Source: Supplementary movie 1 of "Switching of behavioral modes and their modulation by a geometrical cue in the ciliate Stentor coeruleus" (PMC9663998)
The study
The authors film single Stentor cells, large ciliates (0.5–1 mm) that can swim freely or anchor by their posterior end to feed. They measure cell length, swimming speed and path, and ask how the surroundings affect behavior. Earlier work describes three body shapes: droplet, cone and trumpet.

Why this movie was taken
It is part of the basic description of behavior in a plain disk chamber (5 mm inner diameter, 0.2 mm deep) with no added structure. One pond-collected cell, starved for 3 days, is seen in brightfield as a dark object; there is no fluorescent marker. Weak 700 nm light is used to limit light responses. The thin dark circular line is the chamber boundary. Single panel; recording was at 10 frames per second with a 1.25x objective; the printed clock runs from 0.0 to 149.7 s. Scale bar 1 mm.

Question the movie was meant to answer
Do the cell's shape, length, speed and path change over time, and if so, how do they relate to each other?

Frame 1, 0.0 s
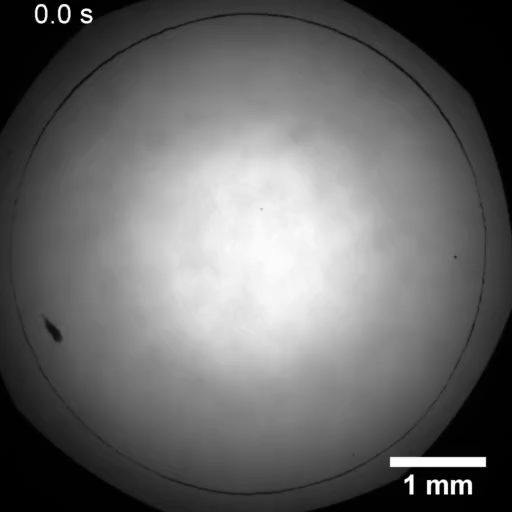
This system is one very large cell, *Stentor coeruleus*, which swims and feeds with cilia and reshapes itself with its own contractile cortex. From other work, rows of body cilia drive swimming, while a band of membranelles around the broad anterior end propels water and draws food toward the mouth. The narrow posterior end carries the holdfast. Two cortical fiber systems set length: calcium-triggered myonemes shorten the cell within milliseconds, and microtubule bundles along the ciliary rows slide to re-extend it over seconds. Extended anchored cells become feeding trumpets, whereas swimmers are usually shorter. The experiment asks whether shape, length, speed and path change together in a bare, shallow chamber, where the starved cell has only a smooth wall and flat surfaces to explore.

The cell now lies about 0.3 mm from the chamber wall as a short cone. Its dark body is about 0.3 mm long, and a fine pointed tail brings the whole cell to roughly 0.37 mm. The point is probably the posterior and the blunt end the anterior, which would lead if it is swimming forward. It is clearly not a long trumpet, which argues against settled feeding, but a single frame cannot show whether it is swimming, how fast, or whether its tail touches a surface.

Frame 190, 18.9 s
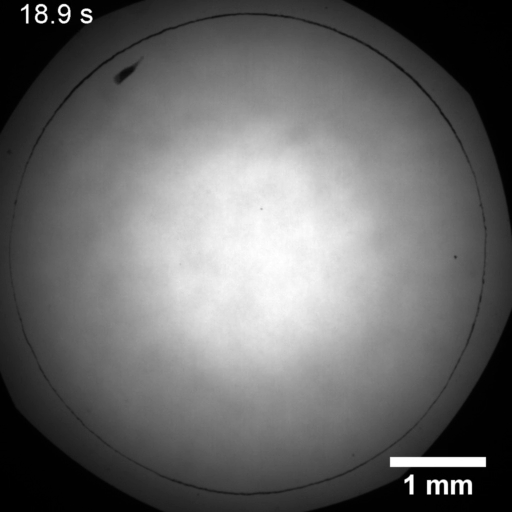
The *Stentor* nears the wall, backs away, reorients and then cruises fast along the wall. It first swims at 0.5–0.85 mm/s, stops with its anterior about 0.1 mm from the boundary at roughly 1.7 s, then swims tail-first for about 0.35 mm at up to 0.36 mm/s. It swings its anterior about 80° toward open water, pauses until about 4.7 s, then turns back and accelerates. Length stays near 0.37 mm, so this looks like an avoiding reaction by ciliary reversal without myoneme contraction. In *Paramecium*, touching an obstacle can let in calcium that reverses the cilia this way [PMC10206458]; here the wall is the probable trigger.

From 8 s the cell holds 0.8–0.9 mm/s, blunt end leading and tail trailing, and covers most of a lap counterclockwise. It swings out 0.2–0.4 mm and returns to the wall every 2–3 s, and its lopsided front swaps sides on the same rhythm. The cell is therefore rolling as it swims, about once per 2.3 s, on a helical path that the wall deflects inward. Length creeps only to about 0.40 mm, so stopping, reversing and cruising all come from ciliary drive rather than large shape change.

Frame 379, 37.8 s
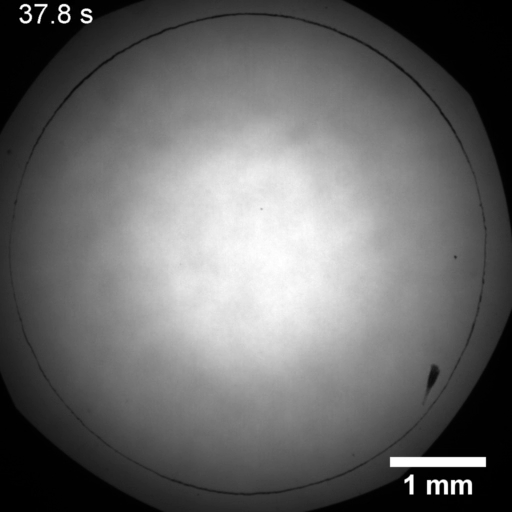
The *Stentor* ends its fast run with a second brief ciliary reversal, this time clear of the wall, then resumes at about half its former speed. It falls from about 0.8 mm/s to a stop by 23.7 s, some 0.3 mm from the boundary, and backs about 0.1 mm in under a second. It then swings right until its anterior meets the wall near 25.3 s, which deflects it left. Wall contact therefore did not cause this stop. Speed stays at 0.2–0.4 mm/s, then climbs to 0.5 mm/s as the path cuts inward to 0.9 mm from the wall at 33 s. At 36 s the cell meets the wall again and turns nearly 90° left within 1.5 s without backing, so contact does not always trigger reversal.

Regular rolling also stops at about 22 s: the lopsided front no longer alternates but keeps to one side for most of 26–36 s. Length grows from about 0.40 to 0.44 mm, all in the thin tail, probably by microtubule sliding with relaxed myonemes. So small a change cannot halve speed through drag. Weaker or less coordinated body cilia would explain both slower swimming and lost rolling, perhaps with membranelles shifting toward feeding-type flow.

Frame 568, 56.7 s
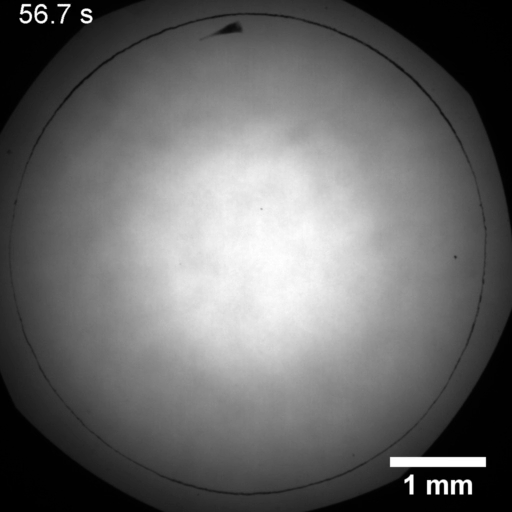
The *Stentor* slows again, switches from left to right turning in open water, and gently backs off after a head-on wall contact. Speed falls from about 0.4 to 0.2 mm/s between 43 and 47 s, more than 1 mm from the wall, so contact did not start it; reduced or redirected ciliary thrust fits better. The path bends left at about 10° per second, then right from about 47 s. Over the same seconds the lopsided front and body bend shift slowly to the other side, consistent with a slow partial roll. An asymmetric oral band fixed to the body would then steer the other way, which probably explains the switch.

At about 53 s the anterior meets the wall almost head-on. The cell stops, slips back about 0.06 mm over roughly a second, then turns right by about 90° in under 3 s and heads clockwise at about 0.2 mm/s. Length holds near 0.46 mm, so this looks like a weak ciliary reversal without myoneme contraction. The right turn was under way before contact, so it need not be wall guidance. The cell is now widest at its blunt anterior edge, which probably displays more of the membranellar band.

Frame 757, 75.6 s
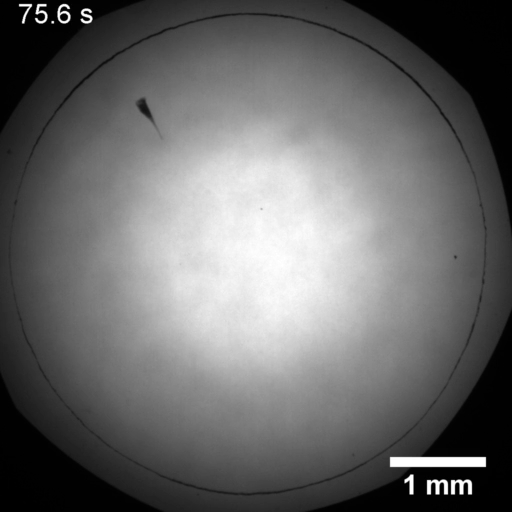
The *Stentor* has settled into slow circling in open water. It turns steadily right through about 255° in 19 s, fastest at first beside the wall and then at 12–14° per second, on an arc roughly 0.7 mm in radius, and reaches about 1.7 mm from the wall. It holds about 0.15–0.2 mm/s, so this curvature comes from the cell's own propulsion. The fine tail travels along behind, ruling out a fixed anchor.

The thin tail lengthens slightly, bringing the cell from about 0.46 to 0.48 mm, so no cortical contraction is visible and turning does not need one. The asymmetric membranellar band probably pushes the anterior persistently to one side. Rolling would average such a bias into a helix, but the bulged flank now stays on the same side throughout, so the cell is not making full rotations. One side may be gliding near the chamber floor or ceiling; in other ciliates, cilia touching a surface stall, which makes thrust asymmetric [PMC6284593]. Slow circling could search locally for food or a holdfast site, but that is a guess.

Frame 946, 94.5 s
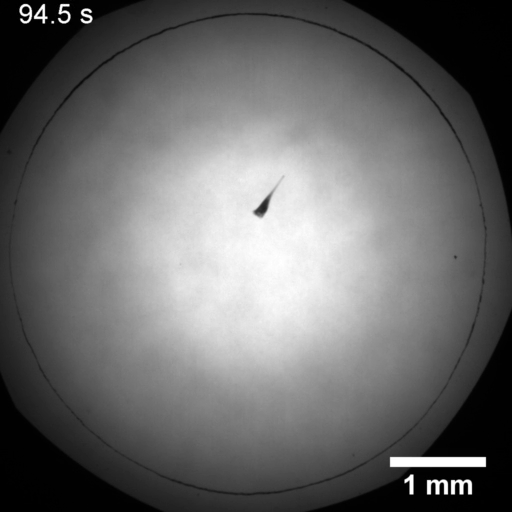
The *Stentor* completes another rightward loop, then drops into very slow swimming in open water. It turns right by about 245°, at roughly 0.2 mm/s for most of the loop. It turns fastest, up to about 35° per second, while its anterior skims the wall between 78.9 and 81.9 s, so contact sharpens the bend. Away from the wall the turn continues the same way, carrying the anterior to about 2.1 mm from the boundary. This strengthens the case for a built-in steering bias, probably from the asymmetric membranellar band with little body rolling.

From about 90 to 93 s speed halves to below 0.1 mm/s and turning slows with it, from about 11 to 5° per second, so path curvature stays similar. That is what weaker overall ciliary thrust, with the same left–right imbalance, would produce. The tail lengthens slightly, taking the cell from about 0.48 to 0.51 mm, and the front stays broad and flared, so cortical contraction is not the brake. Membranelles may be shifting toward feeding flow. The tail still moves, so anchoring is not established.

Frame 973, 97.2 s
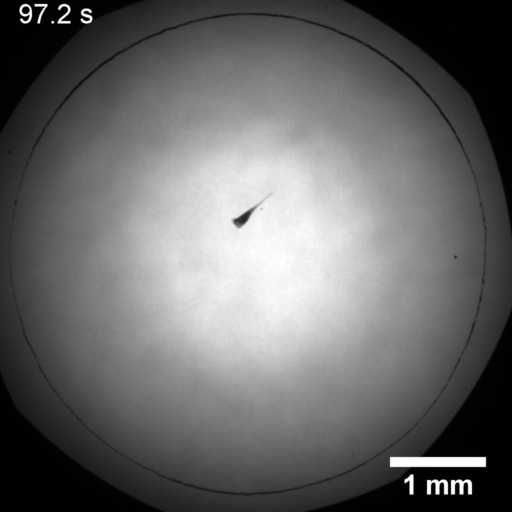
The *Stentor* keeps gliding slowly in open water, so the sudden slowdown led to a sustained low-thrust state rather than a stop. Its anterior advances at nearly 0.1 mm/s while the body turns another 15° to the right, giving a path radius of roughly 0.8–0.9 mm, close to the earlier loops. Thrust therefore seems to stay low with its left–right bias intact. Length holds near 0.51 mm in the flared, thin-tailed form, with no visible myoneme contraction, and the holdfast tip advances at about 0.08 mm/s, ruling out fixed anchoring.

The body bulges on its left flank and keeps that side toward the outside of the turn, so the cell is not rolling. A cell that does not roll cannot average out a sideways push, which fits the steady curve. One flat side may be gliding along the chamber floor or ceiling, but this view from above cannot show its depth.

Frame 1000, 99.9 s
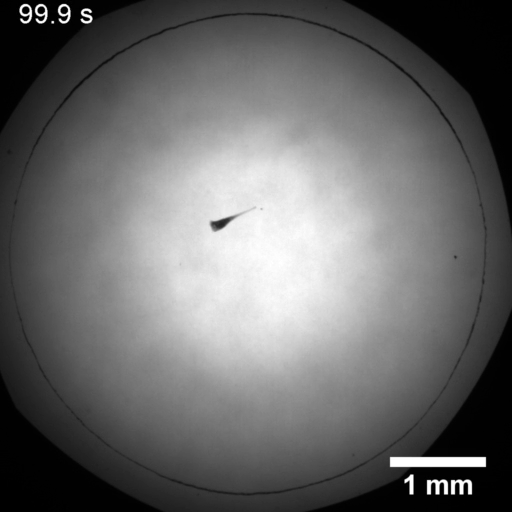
The *Stentor* stays in its slow-gliding state, with no stop, contraction or settling. The body advances steadily at about 0.08 mm/s and turns right by another 15–17°, again on a radius of roughly 0.8 mm. Length holds near 0.51 mm, so the cortex is maintaining its extended, flared form while the cilia supply weak, uneven thrust.

The turn is not about mid-body. The anterior slips sideways to the right more than the tail swings left, putting the pivot nearer the posterior. A sideways push at the anterior would do this, so it modestly supports membranellar steering, although light drag on the tail could contribute. The holdfast tip still moves at about 0.08 mm/s, so it is not fixed. A small particle lying on a chamber surface stays put as the tail passes within about 0.05 mm, so it cannot report whether a feeding current is present.

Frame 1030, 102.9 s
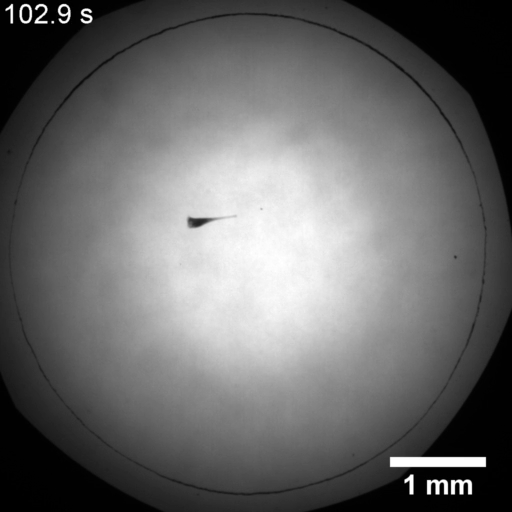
The *Stentor* holds the same slow, right-turning glide. Its anterior advances about 0.25 mm in 3 s, or 0.08 mm/s, while the body turns another 15–17°, again a radius near 0.8 mm. Length stays at 0.51–0.52 mm in the flared, thin-tailed form. Cilia therefore still supply weak, steady thrust while the cortex holds its extension; no myoneme contraction is visible, and any further extension is too small to see over 3 s.

The body profile is lopsided, with its bulge on the left flank and a straighter right flank, and this arrangement persists throughout the turn. A rolling cell should swap those sides, as this one did during its fast run, so rolling is weak or absent, which would leave a steering bias pointing one way. The anterior again slips right about three times as far as the tail swings left, consistent with a sideways push from the membranellar band, although tail drag remains possible. The holdfast tip advances at about 0.07 mm/s, so the cell is still not anchored.

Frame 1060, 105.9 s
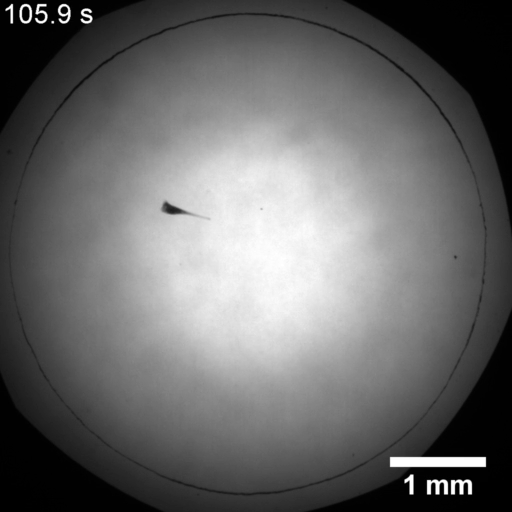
The *Stentor* continues its rightward glide with a slight recovery in ciliary drive. The body now advances at about 0.09 mm/s, up from just under 0.08, and turns 23–24° in 3 s instead of 15–17°. Speed and turning therefore rise together; turning gains a little more, so the path tightens to a radius near 0.7 mm. This fits overall thrust recovering, with the sideways push, probably from the membranellar band, returning at least as fast as the forward push from body cilia. Length remains near 0.52 mm, so neither contraction nor visible extension accompanies the change, and the holdfast tip still moves, at about 0.09 mm/s.

The body keeps its bulge on the left flank and its straighter right flank through this faster turn, so the cell still does not roll. Small changes in how far the right front corner flares probably reflect rocking or local movement of the oral rim; the silhouette cannot separate them.

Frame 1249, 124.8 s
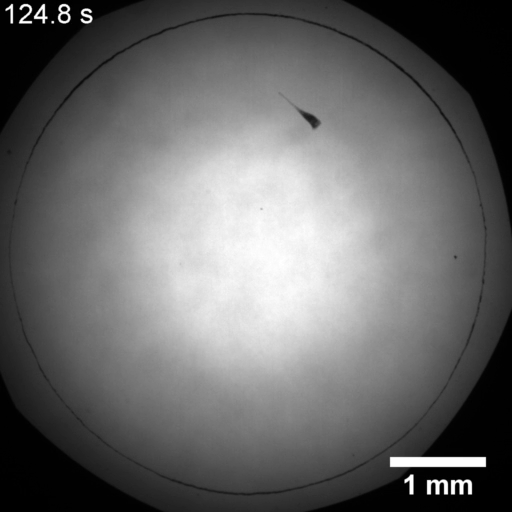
The *Stentor* recovers from its low-thrust state without changing its basic shape. Its anterior speeds up from about 0.12 to nearly 0.2 mm/s by about 117 s, then levels off, while the body turns right through roughly 205°. The anterior stays more than 0.5 mm from the side wall, so this half-loop needs no wall contact and is best explained by asymmetric ciliary drive.

Turning rises early to about 11° per second and then plateaus while speed is still climbing, so the path widens from about 0.7 to nearly 0.9 mm in radius. Probably the symmetric forward drive from body cilia grew more than the membranelles' sideways push; speed and turning are coupled, but only loosely.

Length creeps from about 0.52 to 0.54 mm, in the thin tail, even as speed doubles, and the front remains flared. Extension therefore continues independently of how hard the cilia drive, and the slowdown was not an irreversible step toward settling. The trailing holdfast remains free.

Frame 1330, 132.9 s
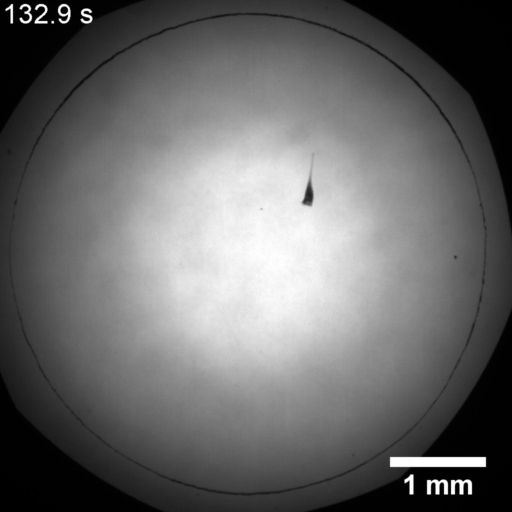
The *Stentor* slips back into its low-thrust glide, so slow swimming is a state it enters repeatedly. Its anterior drops from nearly 0.2 mm/s to about 0.14 and then 0.10 mm/s by about 127 s and stays there, while moving inward from about 1.0 to 1.7 mm from the wall. Wall contact therefore cannot cause this slowdown, which fits weaker ciliary drive.

The right turn persists, about 57° in 8 s, but slackens from about 10° to 6–7° per second. Speed and turning fall together and by similar proportions, keeping the radius near 0.75–0.8 mm. That is what a shared drop in body-cilia thrust and the membranelles' sideways push would produce, with no sign that one failed first.

Length holds near 0.54 mm, slightly above the previous slow phase, so the cortex stays extended without visible myoneme contraction. The right front corner stays flared and the bulge stays on the left flank, so the cell does not roll. The holdfast trails at about 0.09 mm/s, unanchored.

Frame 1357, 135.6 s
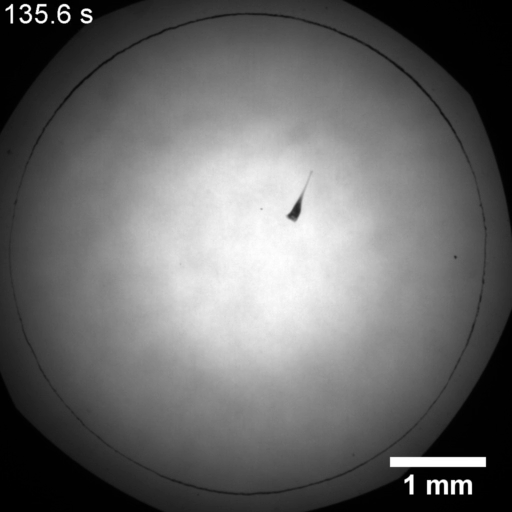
The *Stentor* stays in its low-thrust glide and slows a little more while still turning at full rate. Its anterior now advances at about 0.08 mm/s, down from 0.10, yet the body turns right another 17° in 2.7 s, still about 6° per second. The path therefore tightens slightly, to a radius near 0.7–0.75 mm, though that change is close to measurement error. This fits forward drive from the body cilia fading somewhat more than the sideways push, probably from the membranellar band.

The anterior again slips right about three times as far as the tail swings left, about 1.9 mm from the wall, so the same steering has returned in this second slow phase without contact. The flared right front corner stays on that side throughout, arguing against full rolling.

Length is unchanged at 0.54 mm, so neither myoneme contraction nor further extension accompanies the slowing. The holdfast tip still moves at about 0.07 mm/s, so the cell is not anchored.

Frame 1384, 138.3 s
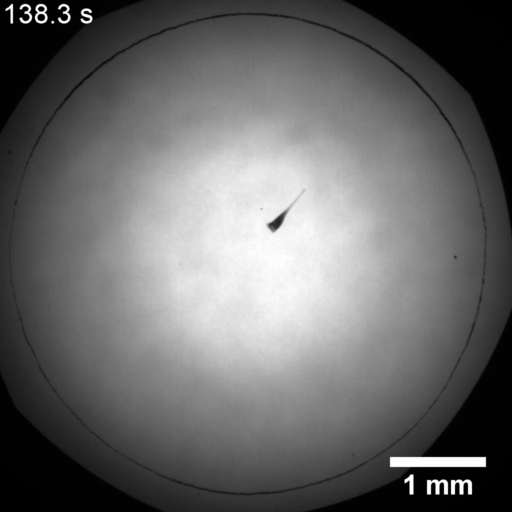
The *Stentor* holds its low-thrust glide and bends a little more sharply to the right, so steering persists while forward drive stays weak. The body advances along its axis at only about 0.08 mm/s, but turns about 18° in 2.7 s, nearly 7° per second compared with 6° before; the path radius stays near 0.65–0.7 mm. The anterior still slips right about three times as far as the tail swings left, now about 2.1 mm from the wall, so no wall contact is steering it. An uneven push from the membranellar band remains the likeliest cause.

The left-flank bulge and straighter right flank keep their sides while the turn continues, so the cell is still not rolling, and slight changes in the front edge are more likely movement of the oral rim. Length stays near 0.55 mm, with no visible contraction, and the holdfast tip trails at about 0.08 mm/s, still unanchored.

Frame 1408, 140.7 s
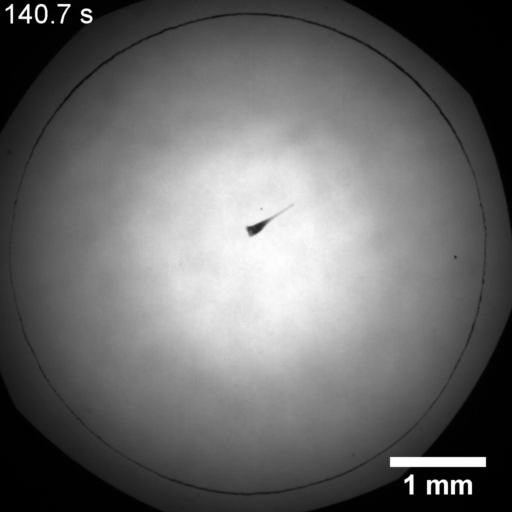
The *Stentor* stays in the same low-thrust, right-turning glide, so this is a stable motor state rather than a cell winding down to a stop. The body advances at about 0.08 mm/s along its axis and turns another 17° or so in 2.4 s. That is about 7° per second and a radius near 0.7 mm, so the slight tightening noted earlier has held but not gone further.

The heading changes smoothly, with no jerk, backing or shortening, which argues against a ciliary reversal or myoneme twitch as the source of the turn. The anterior is now about 2.3 mm from the side wall, almost at the chamber centre, yet still slips right about three times as far as the tail swings left. Steady, uneven ciliary thrust, probably from the membranellar band, remains the best explanation.

Length stays near 0.55 mm, with a flared front and a long thin tail. That outline approaches a trumpet, but the holdfast tip trails at about 0.08 mm/s, so the cell is extended without being anchored.

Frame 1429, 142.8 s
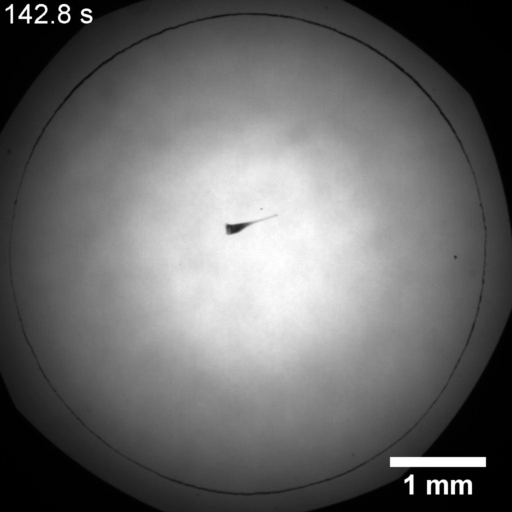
The *Stentor* keeps circling right near the middle of the chamber, and forward drive picks up slightly while the turning rate does not. Speed along the body axis rises from about 0.08 to roughly 0.095 mm/s, a small gain close to measurement error. The body turns another 15° in 2.1 s, still about 7° per second, so the path opens only slightly, to a radius near 0.75–0.8 mm. If the gain is real, it again suggests that forward push, probably from body cilia, can vary a little independently of sideways push from the membranellar band.

The anterior still slips right about three times as far as the tail swings left, more than 2 mm from the wall. The left flank bulges and the right stays straighter, an asymmetry that persists as the cell turns and suggests little rolling.

Length stays at 0.53–0.54 mm in the flared cone, without contraction or further extension. The holdfast tip moves at about 0.09 mm/s, so the cell remains unanchored.

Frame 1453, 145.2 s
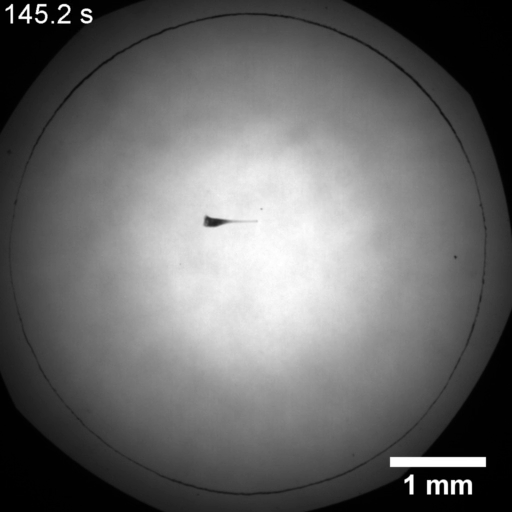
The *Stentor* keeps circling right in its low-thrust state, and the small gain in forward drive fades again. It advances along its axis at about 0.09 mm/s and turns about 16° in 2.4 s, holding a radius near 0.8 mm. The anterior again slips right about three times as far as the tail swings left, now about 1.9 mm from the side wall, so the same steady sideways push continues, probably from the membranellar band.

Toward the end of the interval turning slackens gradually from about 7 to 6° per second as the right front corner flares a little more. Both could come from slight rocking or reshaping of the oral rim, but one coincidence cannot show that the flare sets the steering. The bulge stays on the left flank, so the cell has not rolled over.

Length stays near 0.55 mm, with no contraction, and the holdfast tip trails at nearly 0.09 mm/s, unanchored.

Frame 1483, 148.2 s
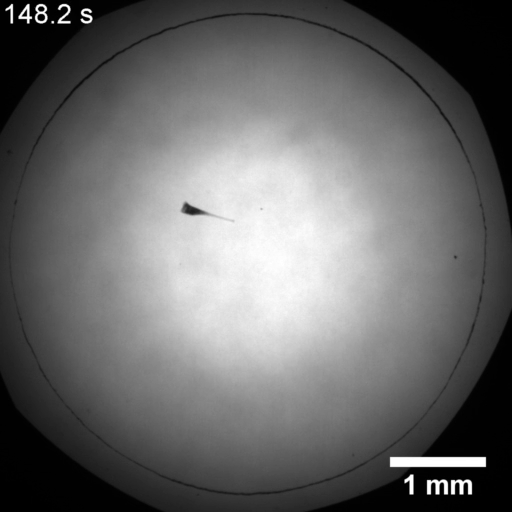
The *Stentor* remains in its low-thrust, right-turning glide, with its steering eased slightly. The body advances along its axis at about 0.08 mm/s but turns only about 15° in 3 s, near 5° per second instead of 6–7°. The path opens to a radius of roughly 0.9–0.95 mm. Forward speed has barely changed, so the sideways push, probably from the membranellar band, weakened more than the forward push. The anterior again slips right at least three times as far as the tail swings left, about 1.7 mm from the wall. The right-front flare persists while turning is eased, so a change in the oral rim could contribute, but the silhouette cannot prove it.

Length holds near 0.55 mm without contraction, and the holdfast still trails freely at about 0.08 mm/s. Over the movie, the cell went from a short, fast, rolling wall-follower to a longer, slow circler that no longer rolls. Yet its tail lengthened steadily while speed fell, rose and fell again, so shape probably accompanies the swimming state without setting moment-to-moment speed.

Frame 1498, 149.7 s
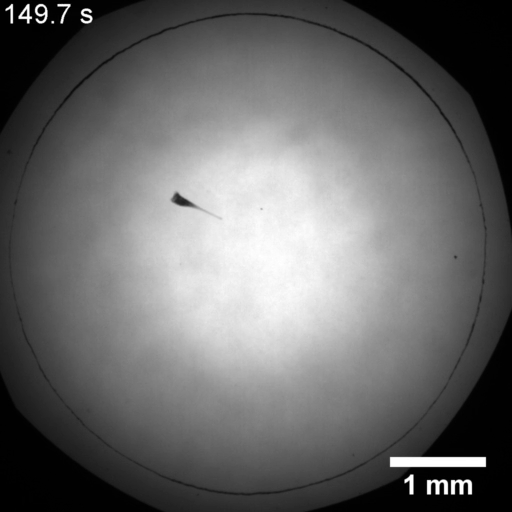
The *Stentor* ends the movie still gliding slowly in open water, and its rightward steering has not faded. The body advances along its axis at about 0.085 mm/s and turns right at about 6° per second, for a radius of roughly 0.8 mm. The easing a few seconds ago was therefore brief. The anterior again slips right more than three times as far as the tail swings left, now about 1.5 mm from the wall, consistent with a persistent sideways push from the membranellar band.

Length is about 0.55 mm, with no myoneme contraction, and the holdfast trails freely at nearly 0.09 mm/s. With its long thin tail and flared front the cell now has a trumpet-like outline, but without anchoring, so the trumpet form does not by itself mean settled feeding. In this one cell, steady elongation from a short cone accompanied slower, curved swimming, perhaps an exploratory phase before attachment, but the movie cannot show which caused which.

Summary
Stentor* swims with cilia and sets its length separately, through contractile myonemes and extending microtubule bundles (known from other work). This cell began as a short cone of about 0.37 mm. It swam toward the wall, stopped at about 1.7 s, backed away for 0.35 mm, paused and reoriented, then cruised along the wall at 0.8–0.9 mm/s from 8 to 21 s, rolling about once per 2.3 s. A second reversal at about 24 s, away from the wall, ended the fast run, and regular rolling had stopped. Speed recovered only to 0.5 mm/s. From about 47 s the cell turned right, backed slightly after hitting the wall at 53 s, and by 75.6 s was circling at 0.15–0.2 mm/s. It entered a glide below 0.1 mm/s at about 92 s, recovered to nearly 0.2 mm/s by 117 s, and slowed again from about 127 s to the end. It finished about 0.55 mm long, flared and thin-tailed, trumpet-like but unanchored, with no visible contraction. Ciliary drive, probably with an asymmetric push from the membranelles, best explains the speed and turning.

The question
Partly answered. Shape, length, speed and path all change: the short cone follows the wall fast, whereas the longer, trumpet-like cell circles slowly in open water. The link is loose, however. Length rose almost steadily, by about 1.3 µm/s, while speed went to zero and back in the first 8 s and again near 24 s, and later halved, doubled and halved between 90 and 127 s. Path radius stayed near 0.7–1.0 mm through the slow circling. One cell making one main transition, without a return to the short form, cannot establish cause or generality.

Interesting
First, the lengthening is in the tail: the dark body stays at about 0.3 mm while the thin posterior grows, in bright and dim parts of the chamber alike. This could mean local cortical extension before attachment. Confidence in the growth is high, in the mechanism low. Higher magnification with labelled cortical rows would test it.

Second, the cell rolls while swimming fast but not while circling, when its bulged flank stays on one side and it turns right for about 100 s. Without rolling, a sideways push from the membranelles is no longer averaged out. Contact with the floor or ceiling may stop the rolling; in other ciliates, cilia touching a surface stall [PMC6284593]. The lost rolling is clear; its cause is a guess. Side-view imaging, deeper chambers and flow tracking with beads could separate thrust from surface effects, and many cells would show whether the handedness is consistent.

Third, the cell backs up three times without shortening: near the wall, in open water and after head-on contact. Ciliary reversal can therefore occur without myoneme contraction, and wall contact is neither necessary nor always sufficient, since the cell hit the wall at 36 s and only turned. The backing is certain; calcium entry as the trigger is inferred from *Paramecium* [PMC10206458]. High-speed imaging of the cilia with calcium recording would test it.

